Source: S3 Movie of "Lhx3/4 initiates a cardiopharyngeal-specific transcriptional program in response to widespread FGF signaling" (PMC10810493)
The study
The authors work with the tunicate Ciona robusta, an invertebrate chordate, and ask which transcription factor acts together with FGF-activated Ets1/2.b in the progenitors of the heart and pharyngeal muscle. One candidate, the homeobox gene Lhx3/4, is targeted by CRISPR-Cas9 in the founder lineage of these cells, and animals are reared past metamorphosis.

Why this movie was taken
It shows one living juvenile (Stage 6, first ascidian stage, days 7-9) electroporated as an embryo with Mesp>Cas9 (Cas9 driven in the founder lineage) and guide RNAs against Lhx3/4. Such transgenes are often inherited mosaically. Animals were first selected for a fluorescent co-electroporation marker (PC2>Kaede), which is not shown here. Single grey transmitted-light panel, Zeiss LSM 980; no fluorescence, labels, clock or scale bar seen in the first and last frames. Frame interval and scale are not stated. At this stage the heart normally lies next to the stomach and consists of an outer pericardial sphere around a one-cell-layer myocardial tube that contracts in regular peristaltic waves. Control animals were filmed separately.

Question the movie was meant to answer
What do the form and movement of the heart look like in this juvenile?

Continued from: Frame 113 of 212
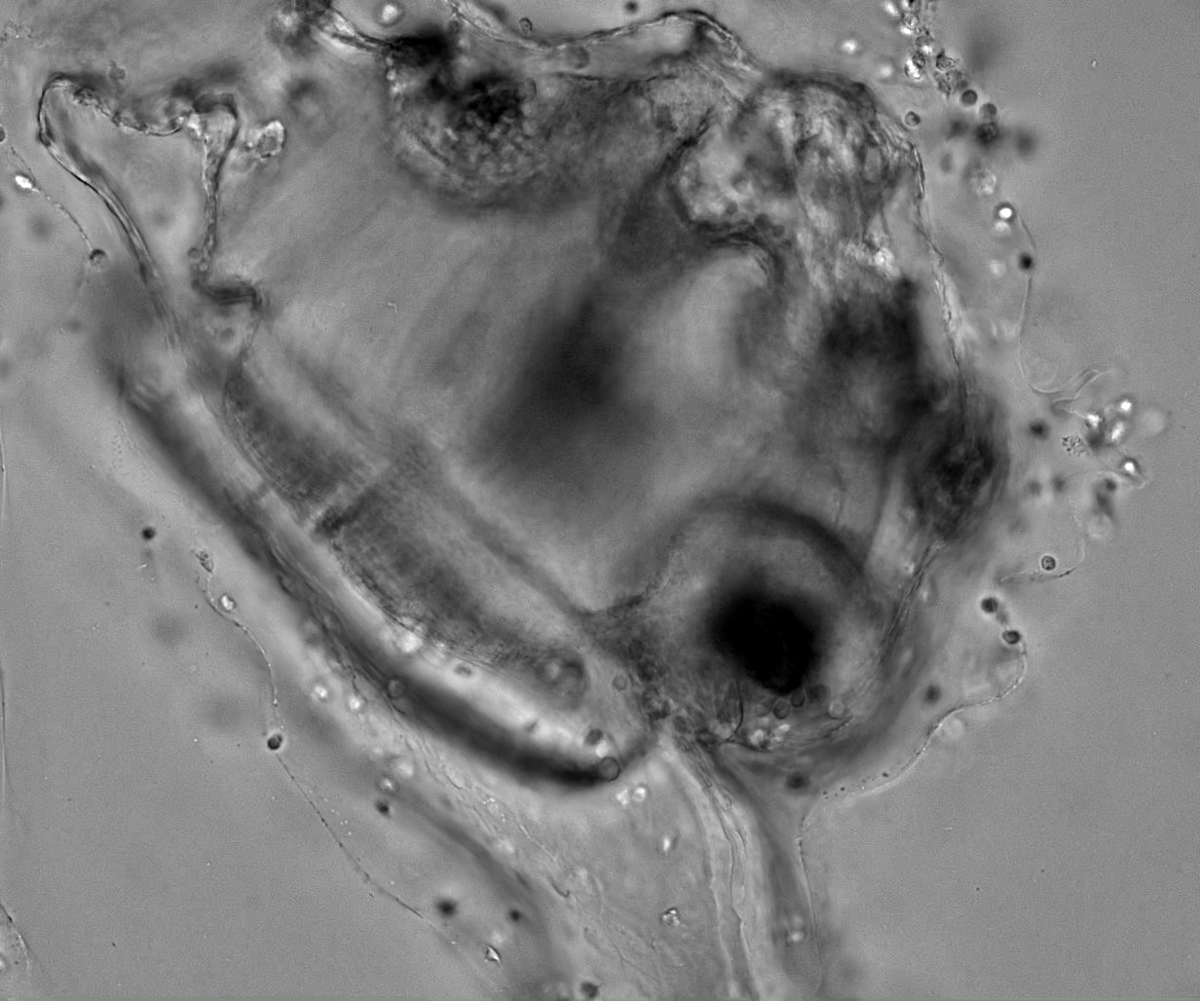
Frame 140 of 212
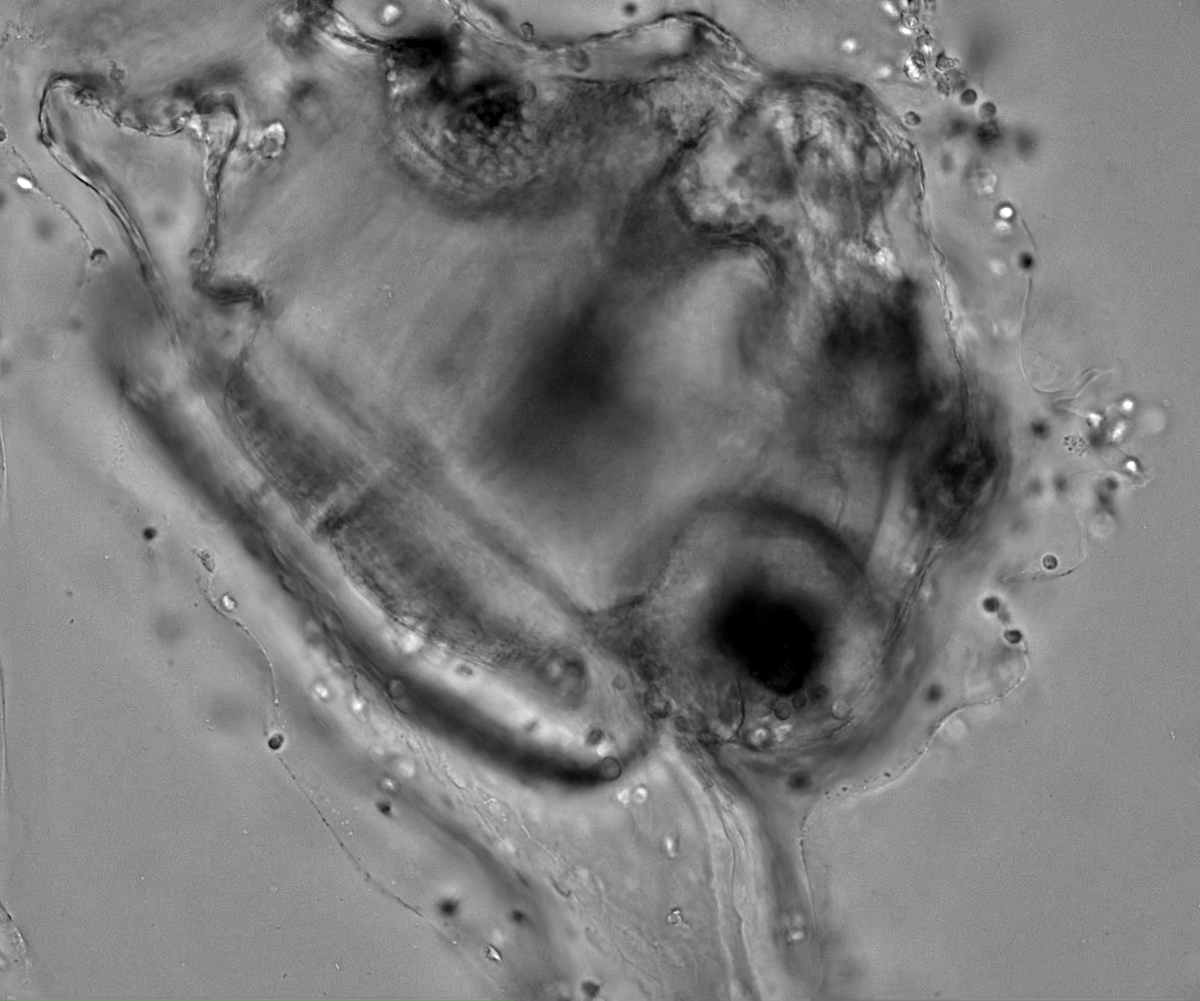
The juvenile's heart region beats once, at frames 116–118, and then stays relaxed to the end of the interval. This beat is slower than the earlier ones, with the tissue held contracted for about three frames before it returns. The pacing has therefore become sparse, though an ascidian heart can pause normally, and without a frame interval or controls I cannot call the pause abnormal.

During the rest, the patch between endostyle and stomach is as still as the tissue around it, which makes the earlier twitches stand out as real contractions. The probable hemocytes around the stomach base keep nearly the same neighbours both during the beat and after it, so no bulk flow appears. Cilia in the probable gill slit continue to flicker while the heart rests, so the branchial pump and the heart run independently here. Slight slow shifts of the outer tunic and stalk look like passive settling.

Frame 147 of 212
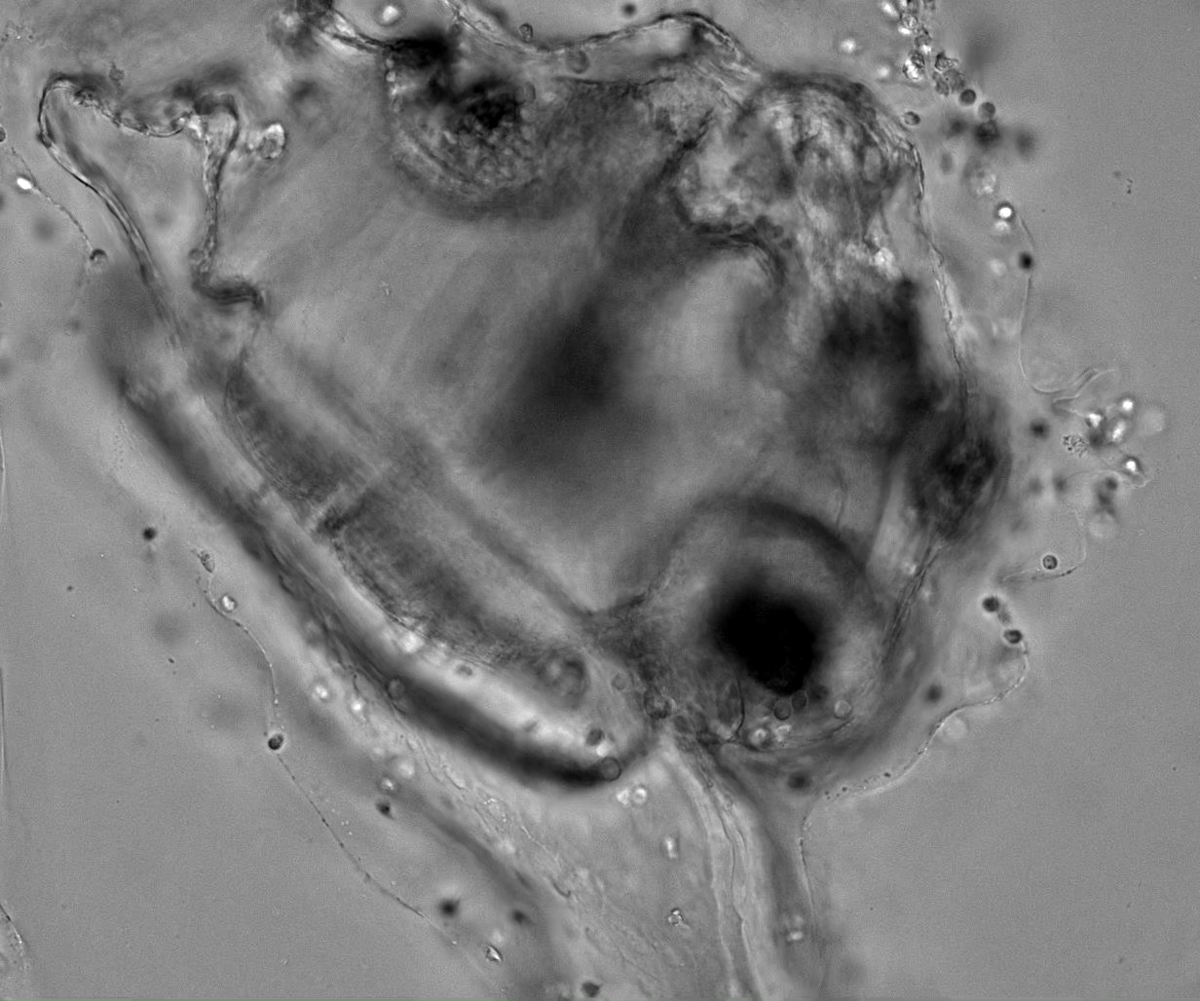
The juvenile's heart region beats again, at frames 142–144, after a long rest. The centre of the tissue between the endostyle's posterior end and the stomach darkens and shifts first, at frame 142. The base is then drawn toward the stomach at frames 143–144, and both relax over the next frame or two. This is a slower twitch than the early ones, with a lag of less than about one frame across the patch. That could be slow conduction between poorly organised cells, but one short sequence does not show a peristaltic wave.

No open tube empties and refills, and the probable hemocytes there and at the stomach base keep the same neighbours. A few loose specks in the surrounding seawater do change place over this time, while the probable blood cells stay put. That fits blood that is hardly pumped, or cells that are attached. The probable gill slit keeps flickering, so its cilia continue to beat.

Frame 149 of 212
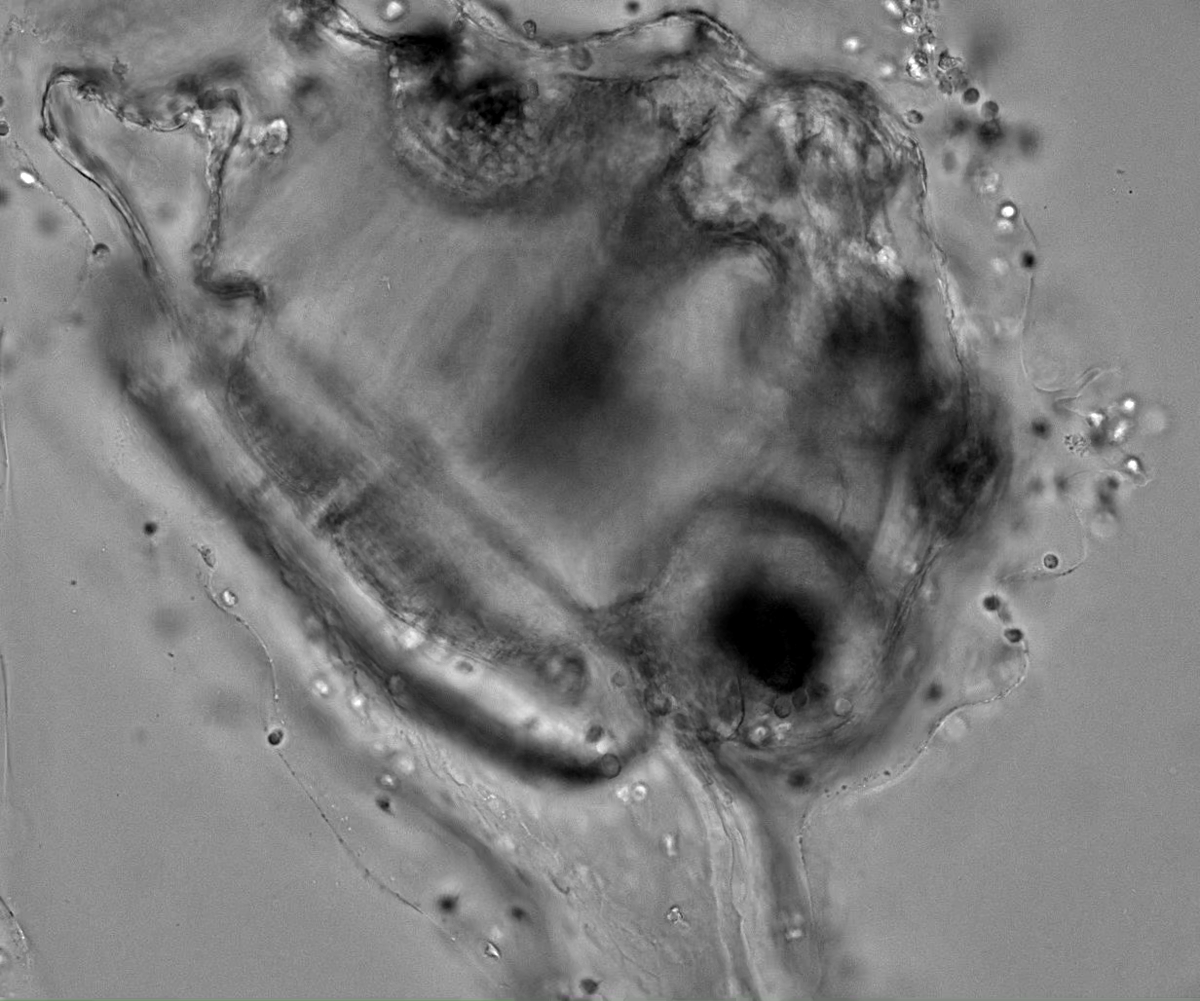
The juvenile shifts and rocks abruptly as one body on its stalk, with no heartbeat. The oral siphon, endostyle and nearby tunic cells move together, while the stomach base and the opposite flank move less, so the animal tilts slightly rather than shortening in one place. The endostyle keeps its shape and cross-striations, so its displacement is not a contraction. A brief pull by body muscle or a passive disturbance could both cause this; the total shift is less than 1% of body length.

The heart patch between endostyle and stomach is carried along in its relaxed shape, so this movement should not be counted as a beat. The probable hemocytes beneath the endostyle follow the surrounding tissue and keep their spacing. The probable gill slit goes on flickering, so its cilia do not stop during this shift, unlike around the earlier jerk. Two frame steps add little about the heart, except that body movement and heart twitches can occur separately.

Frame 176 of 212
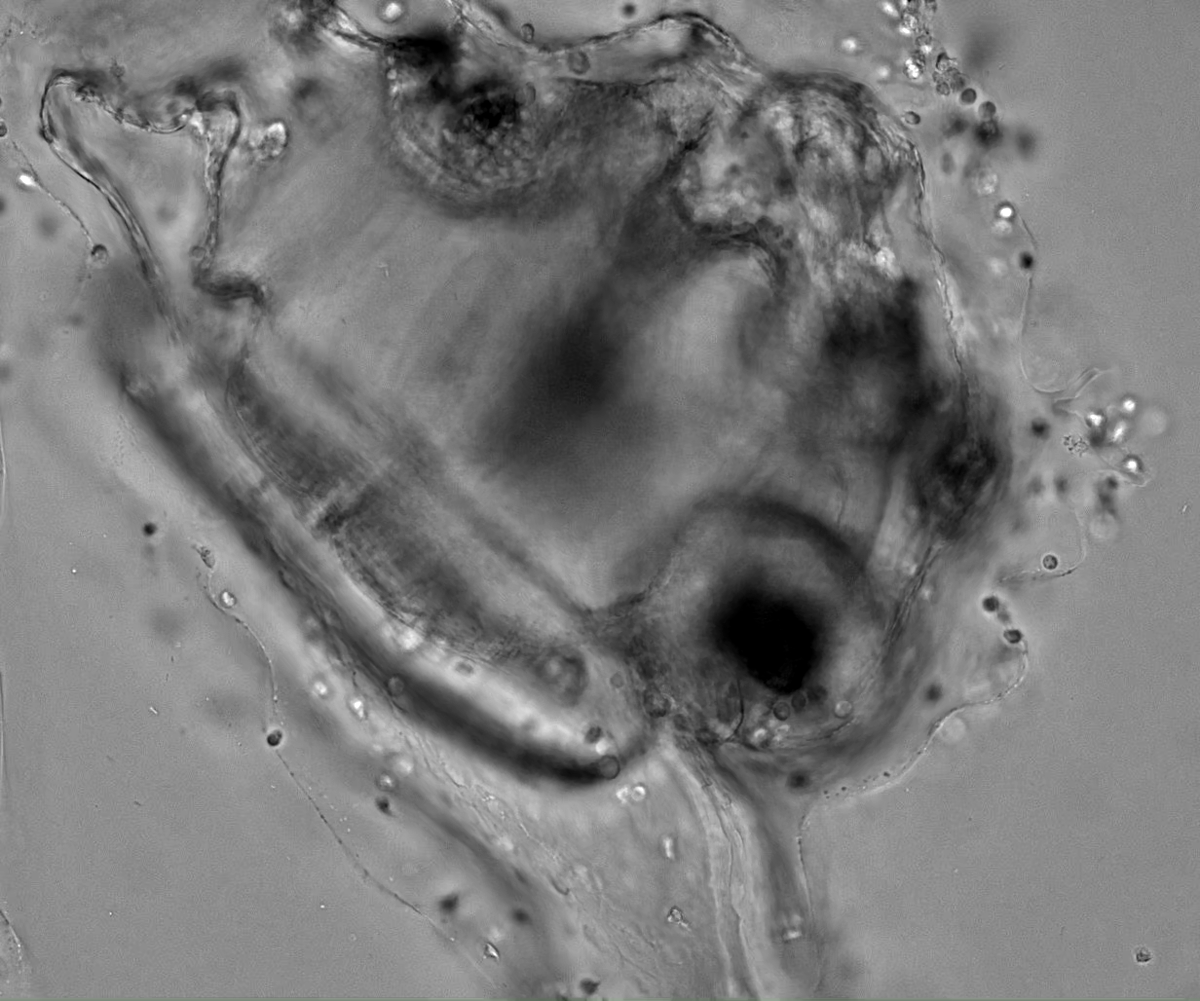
The juvenile's heart region contracts only once over this longer stretch, at frames 168–170, about 26 frames after the start of its previous beat. The centre of the patch shifts first and the base follows within about a frame, drawn toward the stomach by the same small amount as before. The contractile strength is therefore roughly maintained while the beats become rare, which points to infrequent pacing more than to fading muscle.

The arched stomach wall keeps its outline, and the probable hemocytes at the stomach base and beneath the endostyle keep essentially the same neighbours through the beat. In the seawater beside the stalk, a loose cell or particle drifts into focus and keeps moving slowly, so free bodies can move visibly in this time. Again this favours little blood propulsion, or attached cells. The probable gill slit keeps flickering with beating cilia. A small contractile rudiment fits the view better than a missing heart, but no myocardial tube is resolved and some tissue may lie out of focus.

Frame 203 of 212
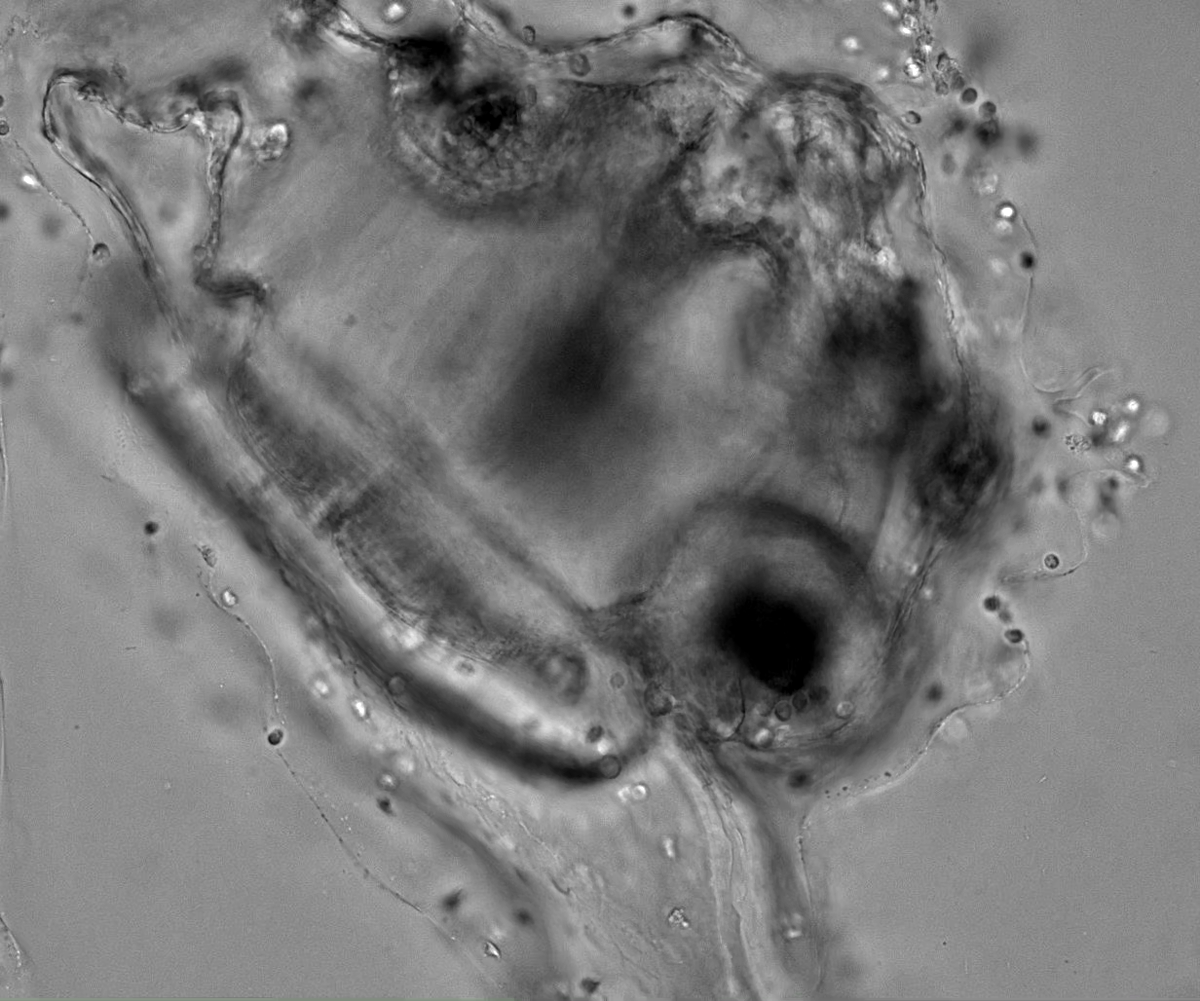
The juvenile's heart region beats three times, at frames 183–184, 190–192 and 201–202, so the spacing is irregular. The beats follow the long rest more closely than the previous few did, and the rhythm has not simply run down. The same tissue between the endostyle's posterior end and the stomach contracts and relaxes without an open tube visibly narrowing and refilling. The probable hemocytes around it keep the same neighbours, apart from small nudges, so no shared flow accompanies the beats.

Late in the interval, small specks appear over the pharynx near the oral siphon and change place, while the endostyle beside them stays still. They could be particles carried by cilia-driven feeding water, but they may be drifting in seawater above or below the animal. The probable gill slit also keeps flickering, which is better evidence that branchial cilia are beating. The animal thus has an active ciliary feeding surface and a contractile heart region, but no visible bulk circulation.

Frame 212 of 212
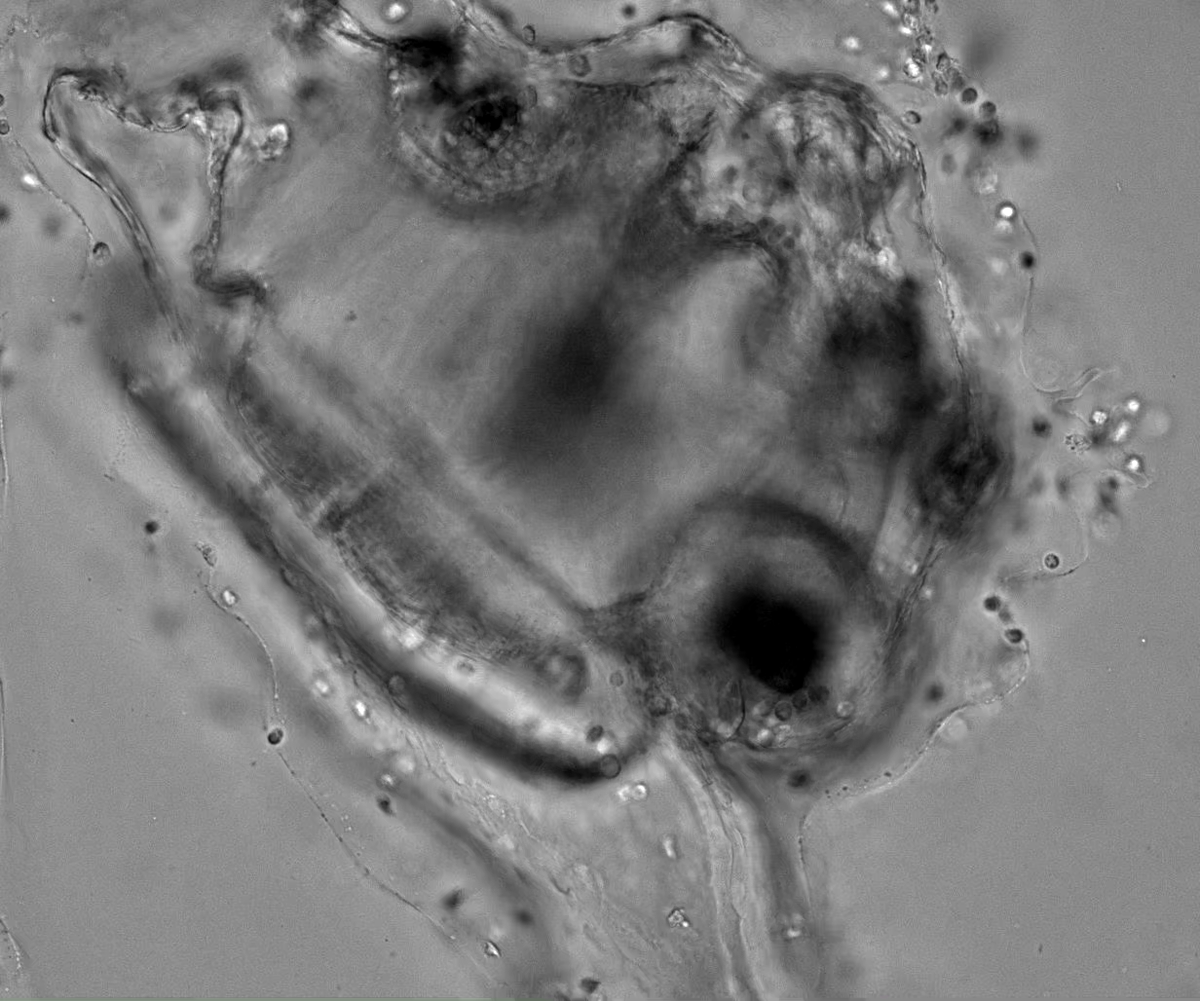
The juvenile ends the recording with its heart region relaxed: no twitch follows frame 203. Such a rest is too short to mean that beating has stopped, since this animal has already resumed after longer ones. One or two round cells at the stomach base change slightly in outline while their neighbours stay put, which could be slow hemocyte crawling or a slight focus change. The probable gill slit still flickers with beating cilia.

Overall, this animal built its endostyle, gut and siphons, and the tissue where the heart belongs can contract. Its beats are small, irregularly spaced twitches of a compact patch, without a resolved open tube, a steady peristaltic wave or visible blood flow. That is consistent with Lhx3/4 being needed to form a properly organised heart, with some myocardium remaining. Mosaic editing could explain the remnant, but a partial requirement for Lhx3/4 is equally possible, and this one juvenile cannot separate them without genotype.

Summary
In a normal *Ciona* juvenile, a one-cell-layer myocardial tube inside the pericardium pushes blood through open spaces by peristalsis. This juvenile, targeted for Lhx3/4 in the Mesp founder lineage, had metamorphosed with endostyle, gut, siphons and stalk in place. No frame interval is given, so times are frame numbers.

The heart region does beat. A compact patch between the endostyle's posterior end and the stomach twitched about 22 times: every 4–7 frames up to frame 54, every 5–8 frames from 73 to 106, then at 116, 142, 168, 183, 190 and 201. It rested between these, for example from 55 to 72 and from 119 to 141. Each twitch lasted two to four frames and drew the base of the patch toward the stomach by only about 2% of the patch's width. The probable hemocytes showed no shared flow with the beats.

At frame 69 a probable gill slit beneath the atrial siphon abruptly became sharp and stopped flickering, as if its cilia had stopped; it resumed at 78–80. The whole body jerked at 71–72 and again at 148–149.

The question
For movement, the movie shows weak, irregularly spaced twitching in place of clear peristalsis. The patch moves almost at once, and its base or its centre can lead by less than about one frame, so no steady wave is seen. In the control juvenile, by contrast, the whole tube deforms as a constriction crosses it, refills over several frames, and blood cells near the stalk jump with most beats. The control heart also rests for tens of frames, so pauses alone are not a defect, and rates cannot be compared without frame intervals.

For form, I see a granular, compact tissue patch bounded on the stomach side by a thin wall, probably pericardium, without the open tube that is visible in the control. A reduced or disorganised myocardial remnant fits best; a missing or motionless heart does not. Depth, focus and overlap could still hide part of a tube. The result is consistent with Lhx3/4 being needed for normal heart formation, but one possibly mosaic juvenile without its genotype cannot establish that. Beating tissue restricted to a small rudiment has also been seen in Ciona after another heart-pathway knockout [PMC13078634].

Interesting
1. Contractility survived although tube form and pumping look impaired. Unedited cells in a mosaic, or Lhx3/4 acting on cell number or organisation more than on contractility, could explain it. Confidence is high for twitching, moderate for a myocardial remnant, low for the cause. Optical sectioning with myocardial and pericardial markers, plus genotyping of sorted lineage cells, would test it.

2. The base led in most beats where timing could be followed (such as 40, 46, 92 and 99), but the centre led in others (105, 142, 168). Beats may start at different sites in disorganised tissue, or these may be normal direction changes in a very short heart. Confidence is low because the leads are near one frame. Fast calcium imaging in mutants and controls would show where each beat begins.

3. Gill-slit cilia apparently stopped at 69, two frames before the body jerked, and the heart's first beat after its pause came at 73. In other ascidians, ciliary arrest accompanies the squirting reflex [PMC10973136], and the control's flicker also drops after whole-body jerks. The jerk at 148–149 brought no arrest. Confidence is moderate for arrest, low for any link to the heart. Controlled touch with fast imaging of cilia, siphons and heart would test it.

